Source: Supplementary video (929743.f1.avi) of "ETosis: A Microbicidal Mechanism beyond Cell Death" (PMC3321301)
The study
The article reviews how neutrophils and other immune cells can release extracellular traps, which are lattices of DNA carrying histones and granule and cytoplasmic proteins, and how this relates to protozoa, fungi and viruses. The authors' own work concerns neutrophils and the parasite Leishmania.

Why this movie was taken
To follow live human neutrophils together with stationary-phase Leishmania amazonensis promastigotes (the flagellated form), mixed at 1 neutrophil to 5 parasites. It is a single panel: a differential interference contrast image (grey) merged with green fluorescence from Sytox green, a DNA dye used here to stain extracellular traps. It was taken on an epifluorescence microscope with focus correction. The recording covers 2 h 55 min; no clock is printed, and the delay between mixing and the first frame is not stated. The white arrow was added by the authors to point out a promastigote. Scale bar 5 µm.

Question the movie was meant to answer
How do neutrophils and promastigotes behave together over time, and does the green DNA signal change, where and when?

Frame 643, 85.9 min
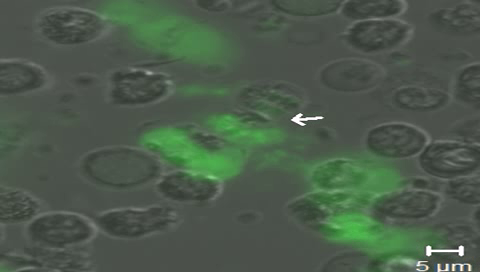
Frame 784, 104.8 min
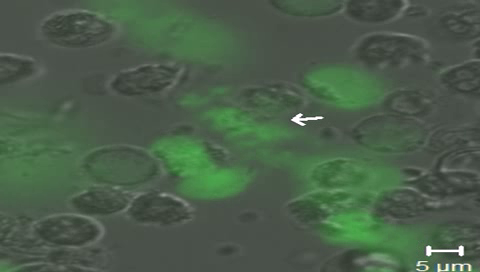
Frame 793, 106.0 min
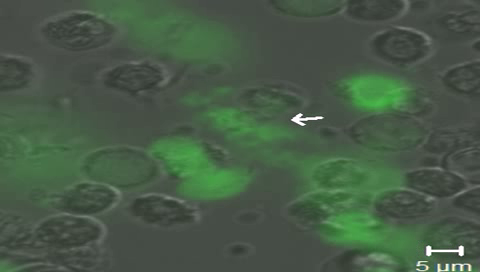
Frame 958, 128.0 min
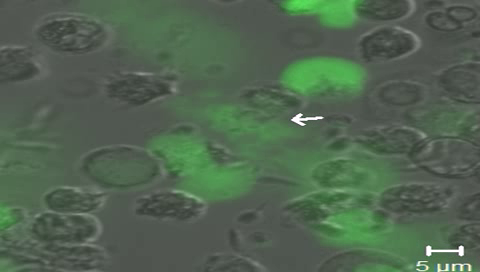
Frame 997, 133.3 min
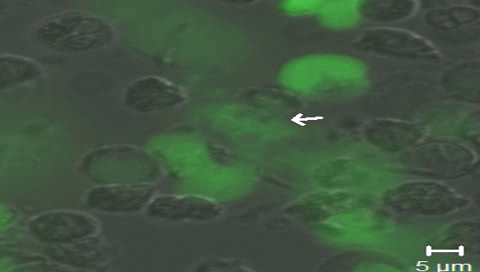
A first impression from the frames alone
A neutrophil stays in a swollen, weakly Sytox-positive state for over 100 min while similar cells burst. Seen: this cell becomes a smooth disc at about 67-71 min. It keeps a sharp border and a weak, even internal Sytox signal to the last frame, and live neutrophils repeatedly touch it. A similar disc bursts about 26 min after swelling. Established: in lytic trap release, the nucleus loses its lobes and chromatin decondenses before the plasma membrane fails. Inference: nuclear decondensation and membrane rupture may be separable steps, leaving this cell stalled, slowly leaking or resealing. A corpse whose intact outer shell retains chromatin is also possible.

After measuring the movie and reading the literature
Leaky dying neutrophil not seen to burst
One dying human neutrophil among Leishmania parasites became a smooth disc for about 105 minutes and visibly took up a DNA dye for the last 80 or so without bursting, while another dye-filling disc in the same field appeared to burst after about half an hour.

First, what cannot be shown. No marker here separates retained chromatin, a necrotic corpse or a nearly empty ghost, and the end of this cell's story was not recorded. 'Stalled' and 'resealing' are therefore untested, and the claim of dye signal for over 100 min came out against the reader.

What is seen: at about 67-69 min a granular neutrophil beside the central two-lobed DNA becomes a smooth oval. Motion inside it stops and its border holds for the remaining 105 min or so while live neutrophils touch it. It rounded rather than clearly swelled.

Green inside it is ambiguous at first. Until about 96 min it is not reliably above fitted haze, and many empty places in the field give an equal reading. Afterwards it exceeds haze continuously, growing about fourfold by 170 min. In the last 20 min none of 210 other positions matches it on both measures. The green ends at the cell outline, 31 inside against 14 outside, and does not fall when neighbouring haze halves. So the cell was filling slowly for at least 79 min, not sitting at a constant level.

Other discs were also followed. One took no dye until it burst at 104.4 min, 31-41 min after its nucleus and body rounded. Three filled weakly: the target did not burst; one at the image edge filled for about half an hour, then dimmed as a bright lobe appeared beside it; the third's fate is hidden. So 1 of 3 is known to remain unburst and 1 of 3 apparently burst. Because the edge disc is cut off, a hidden neighbour could have supplied that lobe.

The best reading is lytic death with gradual leakage before rupture, caught before rupture. Against it, the target's total green is only 13-15% of a burst cell, and the dye-free disc shows leakage need not come first. A necrotic corpse or DNA-poor ghost remains open.

The nearest paper, PMC10285529, already describes gradual permeabilisation before rupture and scores such cells with variable dye signal; PMC6138659 times rounding to rupture. What is left as new is one tracked cell with a minimum leaky time near 79 min, with Leishmania. The source paper's text, legend and all three figures do not report it. Following many discs for longer, with a permeant DNA dye and a membrane dye, would decide it.

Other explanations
1. Corpse from another lytic death (necrosis or pyroptosis-like), permeable, chromatin kept in a durable shell: about 22%. For: no motion, lasting shell, no release. Against: the top-edge disc with similar signal apparently released DNA (1 of 3). Not excludable without markers.

2. DNA-poor ghost or cytoplast with residual nucleic acid: about 12%. For: only 13-15% of a burst cell's green, featureless interior. Against: signal rises steadily and no DNA release from this cell was seen. No permeant dye to test it.

3. Out-of-plane haze or DNA stuck outside: about 5% as the main late source. It is enough to explain the signal before about 96 min. Against it later: 0 of 210 other positions match both measures, the edge follows the outline, and the signal rises while haze falls.

4. Autofluorescence, scaling or compression: about 1%. Disc 2 and the swollen unstained cell read background in the same display.

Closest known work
Nearest: PMC10285529 (Trapalyzer 2023; opened). Same: membrane gradually gains permeability before rupture; a scored class of unburst cloudy neutrophils with highly variable Sytox signal. Differs: separate time points with E. coli, no single cell followed, no dwell time, no Leishmania. Left as new: one tracked cell with a minimum dwell of about 79 min.

PMC6138659 (Neubert 2018; opened). Same: chromatin fills the cell, cell rounds, membrane ruptures; means t1 56, t2 82, t3 116 min with PMA, so about 34 min from maximal expansion to rupture, near disc 2. Differs: stimulus; no leaky unburst cell in the passages read.

PMC5423591 (opened). Same: ionomycin gives pores and intracellular PI before leakage; in necrosis or apoptosis DNA stays in the cell. Differs: stimuli, 15 min intervals.

PMC4682131 (same laboratory, L. amazonensis; opened). Same: decondensed nuclei and Sytox snapshots. Differs: no single-cell tracking in the passages read.

PMC10418979 (opened): chromatin fills the cell, then ejects as 'shoot' or 'cloud'; fixed cells.

PMC6817590 (opened): decondensed chromatin has larger area and lower Sytox intensity.

PMC10611922 (abstract only): pyroptotic corpses retain organelles.

PMC7132277 (Thiam 2020): not available to open, so not used as a test.

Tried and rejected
Sytox signal for over 100 min: rejected; before about 96 min it cannot be told from haze. My own earlier figure of about 95 min of dye uptake is withdrawn for the same reason. Constant, even signal: rejected; it rises. Haze as the sole late source: rejected by the other-positions test. Autofluorescence or scaling: rejected by dye-negative cells. Swelling of the target: not shown. A 26 min delay for disc 2: remeasured as 31-41 min. Resealing: no plateau. Disc 3 as a second survivor or second burst: undecided, because another pale disc overlaps it when bright DNA appears. Plane excess alone is a weak test: 6-10 other positions equal the target late on. The 95th-percentile ring comparison ran against the signal (interior below it in all late windows), but the ring touches the bright lobes.

